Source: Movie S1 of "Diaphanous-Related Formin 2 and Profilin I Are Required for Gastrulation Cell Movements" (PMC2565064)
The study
The authors inject one-cell zebrafish embryos with antisense morpholinos to knock down zdia2, a Diaphanous-related formin (a family of actin-assembly regulators), and examine cell behaviour during epiboly and gastrulation.

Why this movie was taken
It is the control recording, to be compared with a matching recording of a zdia2 knockdown embryo. This embryo was injected with a standard control morpholino (stdMO) that has no sequence match in zebrafish; the dose for this movie is not stated, but 8 ng per embryo was used in related experiments. The embryo was dechorionated, held in low-melting agarose and filmed live from the side at the blastoderm margin, where the marginal deep cells lie, between the germ ring stage and 70% epiboly. Single panel, transmitted-light DIC, 40× water immersion objective, no fluorescent marker. Animal pole is up, vegetal pole down. One frame every 10 s for 20 min; the printed clock runs from 00:00 to 20:00 (min:s). Printed scale bar 100 µm.

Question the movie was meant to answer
How do the marginal deep cells of a control embryo behave over this period, in position, shape and cell surface?

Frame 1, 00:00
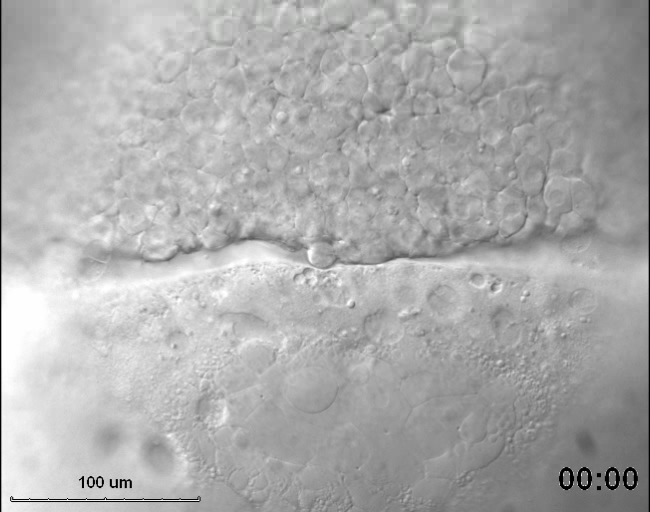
The system is the advancing margin of a zebrafish blastoderm as epiboly spreads it over the yolk cell. Deep cells, the future embryo proper, lie beneath a thin epithelial enveloping layer (EVL) and over the yolk syncytial layer (YSL), a nucleated cytoplasm continuous with the yolk cell. From other work, the EVL and YSL are mechanically coupled and pull vegetally, while deep cells spread by intercalating; at the germ ring, marginal deep cells also move inward and migrate, using actin-driven protrusions and blebs. Formins such as zDia2 nucleate and elongate actin filaments, so knockdown could impair these movements. This control embryo supplies the normal baseline for cell position, shape and surface activity.

At 00:00 the deep cells form a cohesive, closely packed mass, rounded to polygonal and roughly 15–20 µm across. Their margin is uneven: individual cells bulge from it, and one rounded cell sits ahead of its neighbours, against the yolk cell surface. A smooth, cell-poor gap separates much of the margin from the granular yolk cell, so deep cells have not yet filled this space; the EVL probably spans it but is not resolved. Round outlines in the yolk cell's cytoplasm just vegetal to the margin are probably YSL nuclei, with large yolk globules farther vegetally. Movement and blebbing cannot be judged from one frame.

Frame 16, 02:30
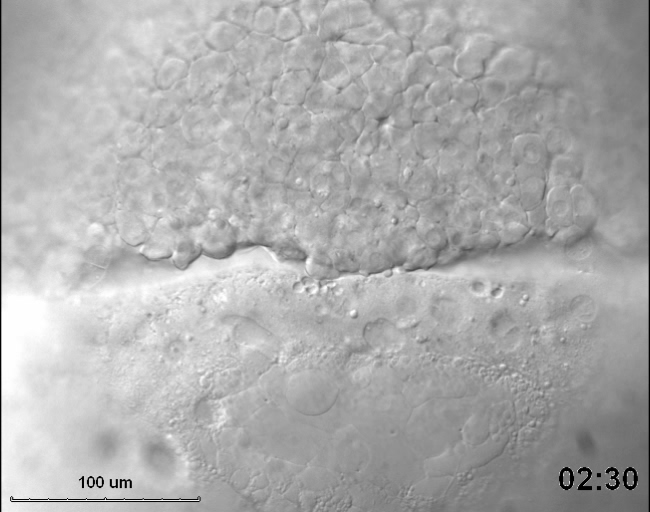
The marginal deep cells are advancing vegetally as a cohesive front, with surfaces that change shape within tens of seconds. Near the leading rounded cell, the margin moves forward roughly 7–8 µm in 2.5 min, while cells deeper in the blastoderm move less and mostly keep their neighbours. That leading cell extends a small protrusion over the yolk cell surface, and adjacent cells come up beside it, so by 02:30 it is partly incorporated into the front. Small rounded bulges appear at other marginal cells, consistent with blebs, where cytoplasmic pressure pushes out membrane locally detached from the actin cortex; DIC cannot show the cortex itself.

Granules and vesicles in the yolk cell's cytoplasm near the margin also shift vegetally, by about 4–5 µm, so part of the advance is probably shared epibolic movement, or slight embryo drift. The deep cells gain somewhat on this cytoplasm centrally, but the flanking gap remains open.

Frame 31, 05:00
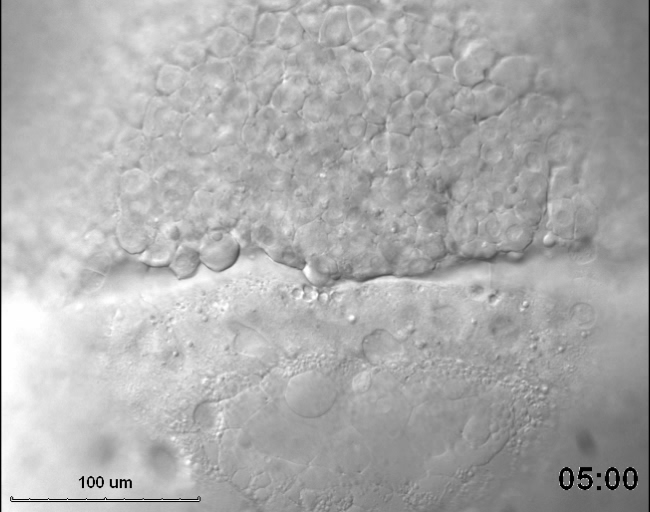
The control margin keeps moving vegetally, but individual cells advance unevenly. On one flank, a marginal cell rounds up into a smooth sphere about 20 µm across and bulges roughly 6–7 µm farther toward the yolk cell, while a notch opens beside it. It has probably reduced its contacts with that neighbour as cortical tension rounds it; entry into mitosis could look similar, but no division is visible. Small bulges on its animal side persist for minutes, so they may be overlapping small cells or fragments, not brief blebs.

The central leading cell gains only about 4 µm and barely outpaces the yolk cytoplasm's granules (about 3 µm), suggesting it now moves largely with the yolk cell surface. Beside it, the lumpy margin becomes a smoother, continuous edge, probably as deep cells pack together. On the opposite flank the front also advances, narrowing the gap, while a cleft remains between the main mass and the outermost cells.

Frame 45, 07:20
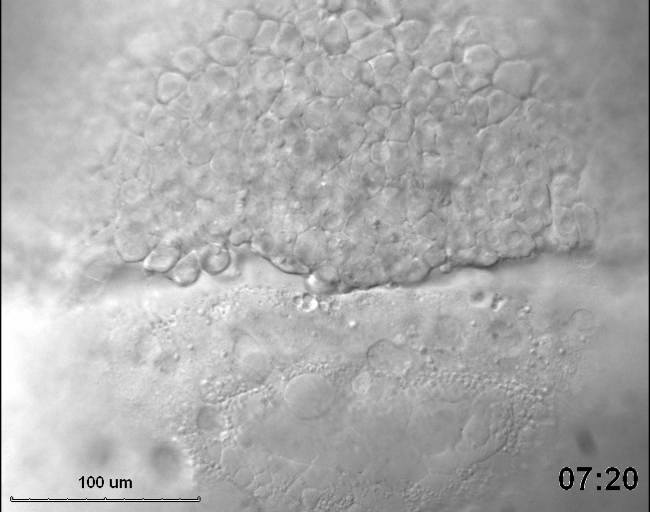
The deep-cell margin continues its vegetal advance while marginal cells reshape their surfaces. Its central edge gains about 4–5 µm, against roughly 3–5 µm for granules in the adjacent yolk cytoplasm. A large yolk globule farther vegetally moves only about 1 µm, which argues against whole-embryo drift and for flow or towing of the marginal cytoplasm with epiboly.

On the flank, the rounded cell stays spherical until about 06:20, then its sharp outline shrinks from 20 to roughly 15 µm while a faint skirt appears around it. The skirt does not extend beyond the cell's earlier outline, so it gives little sign of a lamella spreading outward. The cell more likely tilts or shifts in depth, leaving part of its body out of focus, while its neighbours stay sharp. It has not divided, weakening the mitosis explanation. Its neighbours also look rounder and more loosely joined.

A small bulge beside the central leading cell at 05:20 has largely gone by 05:50, fitting a short-lived bleb. On the opposite flank, the cleft between the outer cells and the main mass persists, though its vegetal end blurs, and small bulges come and go at the edges of the cells around it.

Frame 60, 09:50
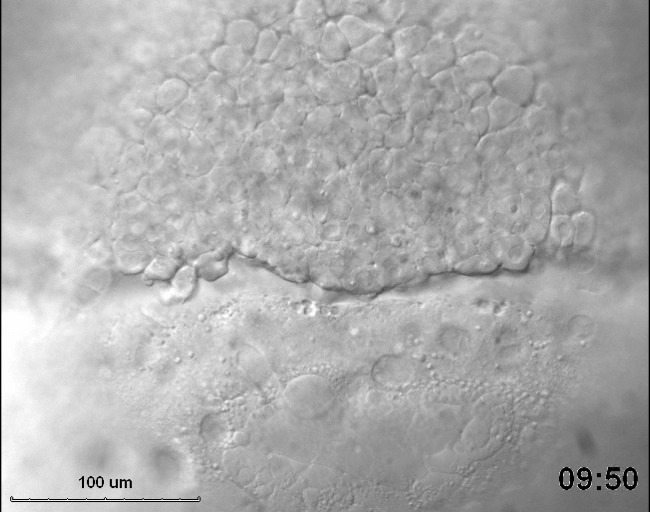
The marginal deep cells switch between rounded and protrusive shapes as the front keeps moving. On the loose flank, the spherical cell with the skirt becomes angular and elongated by about 08:40 and lies against its neighbour, while the skirt fades. From about 08:10 the adjacent cell pushes a smooth, pale lobe toward the yolk cell, reaching roughly 9 µm by 09:50. Its persistence and growth over more than a minute suggest an actin-supported protrusion, though it could begin as a bleb.

The central edge gains about 3–4 µm, close to the nearby granules (3–4 µm), and becomes smoother as the former leading cell flattens or is overlapped. The flanks gain roughly 3–6 µm, but the notch beside the loose flank barely moves and is now the deepest recess in the front. Probable YSL nuclei move vegetally about 3–6 µm while the large yolk globule stays almost put, supporting epibolic transport of the yolk cytoplasm. Deep cells behind the margin move about 4–5 µm, slightly more than most of the edge itself, so they are closing on it.

The cleft beside the outermost cells stays open; those cells remain recessed but move about as fast as the main mass.

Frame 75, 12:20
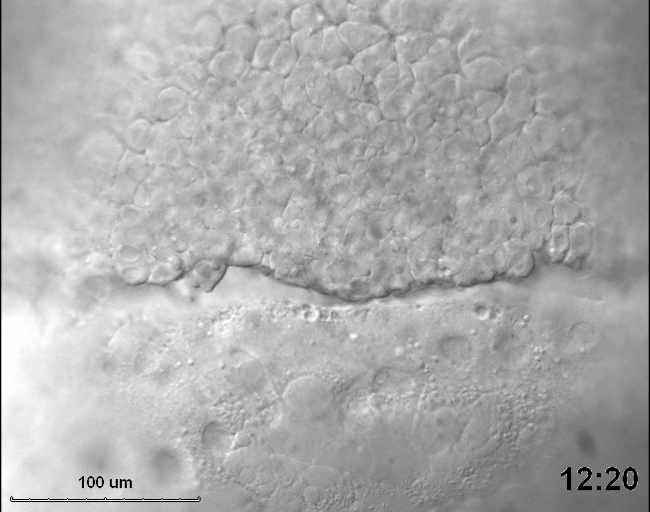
One marginal cell on the loose flank leaves the focal plane while the front moves on. The cell with the pale lobe draws into a rounded, pale body by about 10:40, still ahead of the edge, then fades almost completely by 12:20. Its neighbours and the yolk granules stay sharp, so the whole cell has probably moved in depth; retraction of the lobe alone would not explain it. Marginal mesendoderm cells are known to internalize by ingression at this stage [PMC12273642], and this would fit, but the movie cannot show whether the cell went deeper or more superficial.

The angular cell beside it swells out a smooth, rounded bulge about 6–8 µm across at 11:00, probably a bleb pushed out by cytoplasmic pressure. A second outline appears beyond it at 11:50, and by 12:20 the cell points toward the yolk cell. Smaller bulges appear along the central edge and its slope at 10:20–10:40 and are largely gone by 11:00, also fitting blebs.

The notch beside the loose flank advances about 8 µm, while the central edge gains about 3 µm, matching the nearby yolk granules. Recessed cells therefore add local spreading or rearrangement to shared transport; probable YSL nuclei move about 2–4 µm. On the opposite flank, the outer cells advance about 5 µm and the cleft becomes less distinct.

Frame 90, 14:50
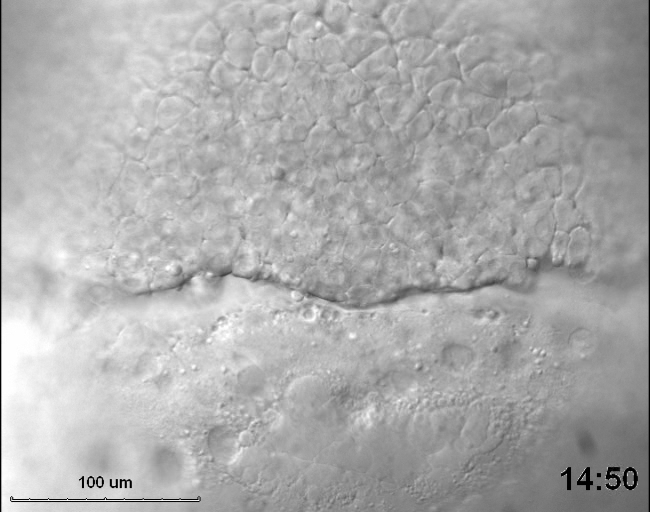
A second loose-flank cell blebs and then leaves the focal plane as the front passes it. The angular cell rounds up by 13:10, then within about 20–30 s, from 13:20, pushes out a clear, hemispherical lobe. Such fast inflation favours a bleb, probably driven by cortical contraction. From 14:00 the lobe blurs, but the cell body blurs with it while the yolk granules stay sharp, so retraction of the lobe was not seen. By 14:50 only a pale smear lies ahead of a smooth margin. Like the cell before it, this one has probably slipped under or over its neighbours; internalization would fit but cannot be claimed. Small bulges also appear along the adjacent slope, and one sits ahead of the edge at 14:50.

The central edge gains about 2–3 µm while the nearest yolk vesicles hardly move, so the gap narrows slightly and carriage by the marginal cytoplasm alone does not explain the central advance. Cells well behind the margin move about 4 µm, so they again close on the edge, which must be packing or losing cells from this plane.

On the opposite flank, the cleft reopens around 13:10 and shortens again, suggesting labile contacts. The outermost cells stay recessed but advance about 4 µm, so they do not fall farther behind.

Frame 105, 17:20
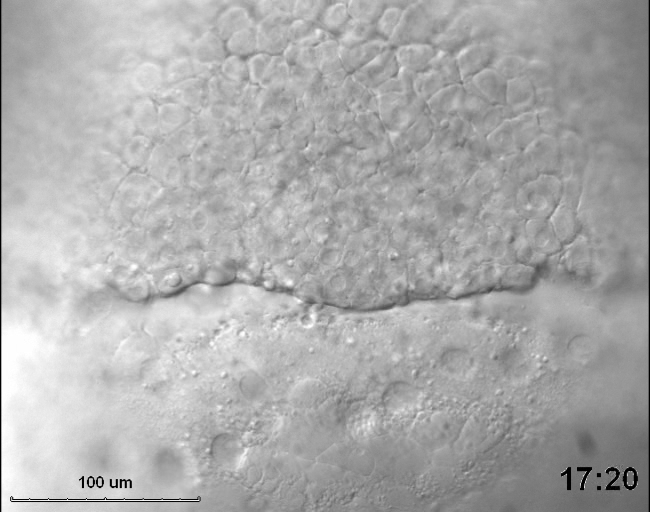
The front is still evening out as its recessed parts catch up. The notch on the loose flank gains about 4–5 µm, while the central edge gains only about 2–3 µm. Nearby yolk vesicles move about 2–3 µm and probable YSL nuclei roughly 2–4 µm, so the yolk cytoplasm near the margin is again moving with the front. Cells behind the margin advance a little faster, close to 4 µm.

In the notch, a smooth oval cell comes into view at the edge by about 17:00, filling the recess where the blurred cell last lay. It probably moved in from beneath or beside its neighbours, although a focus shift could also reveal it. The small bulge that sat ahead of the margin at 14:50 is lost by 16:00, either retracted like a bleb or overtaken by the advancing edge.

On the opposite flank, a marginal cell extends a rounded front into the step beside the outermost cells. Those cells become more compact around 15:40, then blur by 17:20, so their contacts are hard to follow here.

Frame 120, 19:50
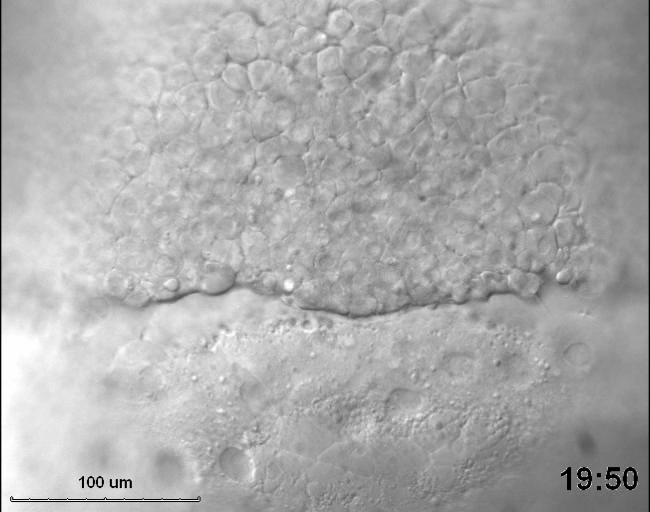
The marginal deep cells continue vegetally together, but some round up within the front, so the smoothing I described earlier is not a steady trend. In the former notch, the oval cell stays in place and rounds to about 19 by 17 µm, its free edge moving roughly 5 µm toward the yolk cell. Its size and persistence mark it as a whole cell rather than a bleb. It has probably emerged further from between its neighbours under cortical tension, though a change of focal plane may exaggerate this.

On the opposite flank, the smooth edge becomes scalloped from about 18:40, as one marginal cell bulges forward and ends with an angular tip. A faint straight line runs from that tip across the gap, perhaps a thin protrusion or an EVL cell border. The outermost cells stay recessed behind it, and one carries a round, bleb-like bulge of about 6–8 µm from 19:40.

The central edge gains about 3 µm, nearby yolk vesicles about 1–2 µm and probable YSL nuclei about 2–4 µm. Added across the notes, the centre has advanced roughly 27 µm in 20 min, while cells 10–60 µm behind the edge moved about 32–35 µm. The control margin therefore advances cohesively while cells converge on it, probably by packing or by leaving this plane at the edge, with continual local rounding, protrusion and short-lived blebs.

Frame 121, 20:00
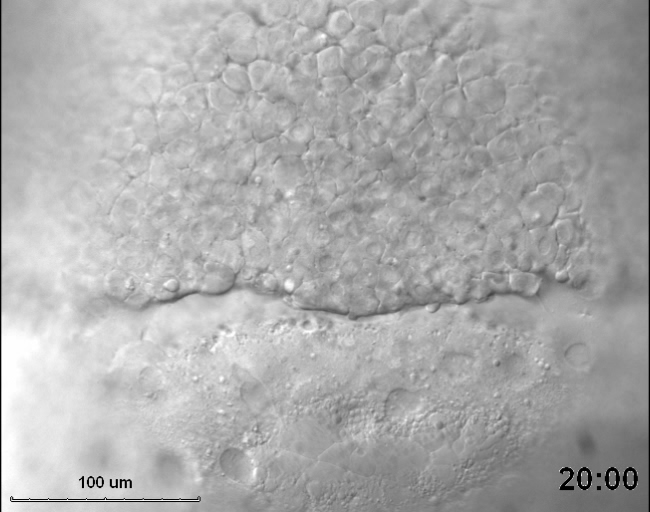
Over these last 10 s the deep-cell front does not measurably advance, as expected at the earlier pace of about 1.4 µm per minute, but marginal cells still change their surfaces. On the slope between the centre and the opposite flank, a rounded bulge about 8 µm wide and 5 µm deep stands out from the edge, where only a slight irregularity was visible at 19:50. A smaller nub also becomes distinct at the most vegetal point of the front. Such rapid local swelling fits blebs, probably driven by cytoplasmic pressure, but a slight focus change could sharpen both, and the recording ends before any retraction can be seen.

The oval cell in the former notch keeps its shape and position, supporting its reading as a whole cell. On the opposite flank, the marginal cell keeps its angular tip, and the blurred rim that lay along its vegetal side at 19:50 is no longer seen; this may be withdrawal or a small change in depth. The control therefore ends with its margin cohesive and its cell surfaces still active.

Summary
Epiboly spreads the blastoderm over the yolk cell. From other work, the enveloping layer and yolk syncytial layer (YSL) move vegetally, and deep cells may fill the space they open [PMC3744077]. Here the deep-cell centre advanced about 27 µm in 20 min and the whole visible edge about 25 µm, as a cohesive front. Nearby yolk vesicles moved about 22–23 µm and probable YSL nuclei roughly 21–30 µm, so much of the advance is probably shared transport. Deep cells 10–60 µm behind the edge moved farther, about 32–35 µm, so cells converged on the margin.

Local behaviour was uneven. The leading cell at 00:00 was incorporated into the front by about 09:50. One flank loosened around 05:00, where a cell rounded up, then became angular by 08:40. Its neighbour extended a lobe from 08:10, rounded up, and left the focal plane by 12:20. The angular cell blebbed at 11:00 and 13:20–13:40, then blurred out by 14:50. The notch deepened until 09:50 and recovered by 17:20, and an oval cell appeared in it by 17:00. Small bulges, probably blebs, came and went at 05:20–05:50 and 10:20–11:00; new ones appeared at 20:00. The outermost cells of the opposite flank stayed recessed but kept pace.

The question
Control marginal deep cells advance vegetally as a cohesive front, at about 1.3–1.4 µm/min, while individual cells alternate between rounded, angular and protrusive shapes. Their surfaces form small, brief bulges that fit blebs, and occasional longer-lived lobes.

The movie answers the question partly. Collective position is clear (00:00, 05:00, 12:20, 20:00), and marginal shape changes are clear at 05:00, 08:10–10:40, 11:00 and 13:20–13:40. Surface activity is visible, but DIC cannot separate blebs from actin-driven protrusions, and movement out of focus hides how both large lobes ended. Internalization would fit the two cells that left the plane but was not demonstrated. One control embryo cannot show what zdia2 does.

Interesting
1. Yolk granules and probable YSL nuclei stream vegetally past a large yolk globule that moves only about 6–7 µm. The cytoplasm may shear over the yolk mass. I am fairly sure of the differential movement, less of the cause. Nuclear and yolk labels with 3D tracking, plus local laser cutting of the yolk cortex, would test it.

2. Deep cells behind the edge outpace it by about 7–10 µm in 20 min, and two marginal cells in turn round up, protrude and leave the focal plane. Cells may be packing at the margin, or turning inward there, since mesendoderm cells ingress at this margin [PMC12273642]. I am fairly sure of the convergence, less of the fate. Labelled nuclei and membranes tracked in 3D would show whether these cells end up beneath the front.

3. On one flank, a lobe grew over more than a minute, while a later one inflated within about 30 s. Neighbouring cells may use both actin-supported protrusions and blebs, as zebrafish mesendoderm progenitors do [PMC2994655]. Confidence is moderate. Mosaic membrane and F-actin reporters, with myosin inhibition, could distinguish them.

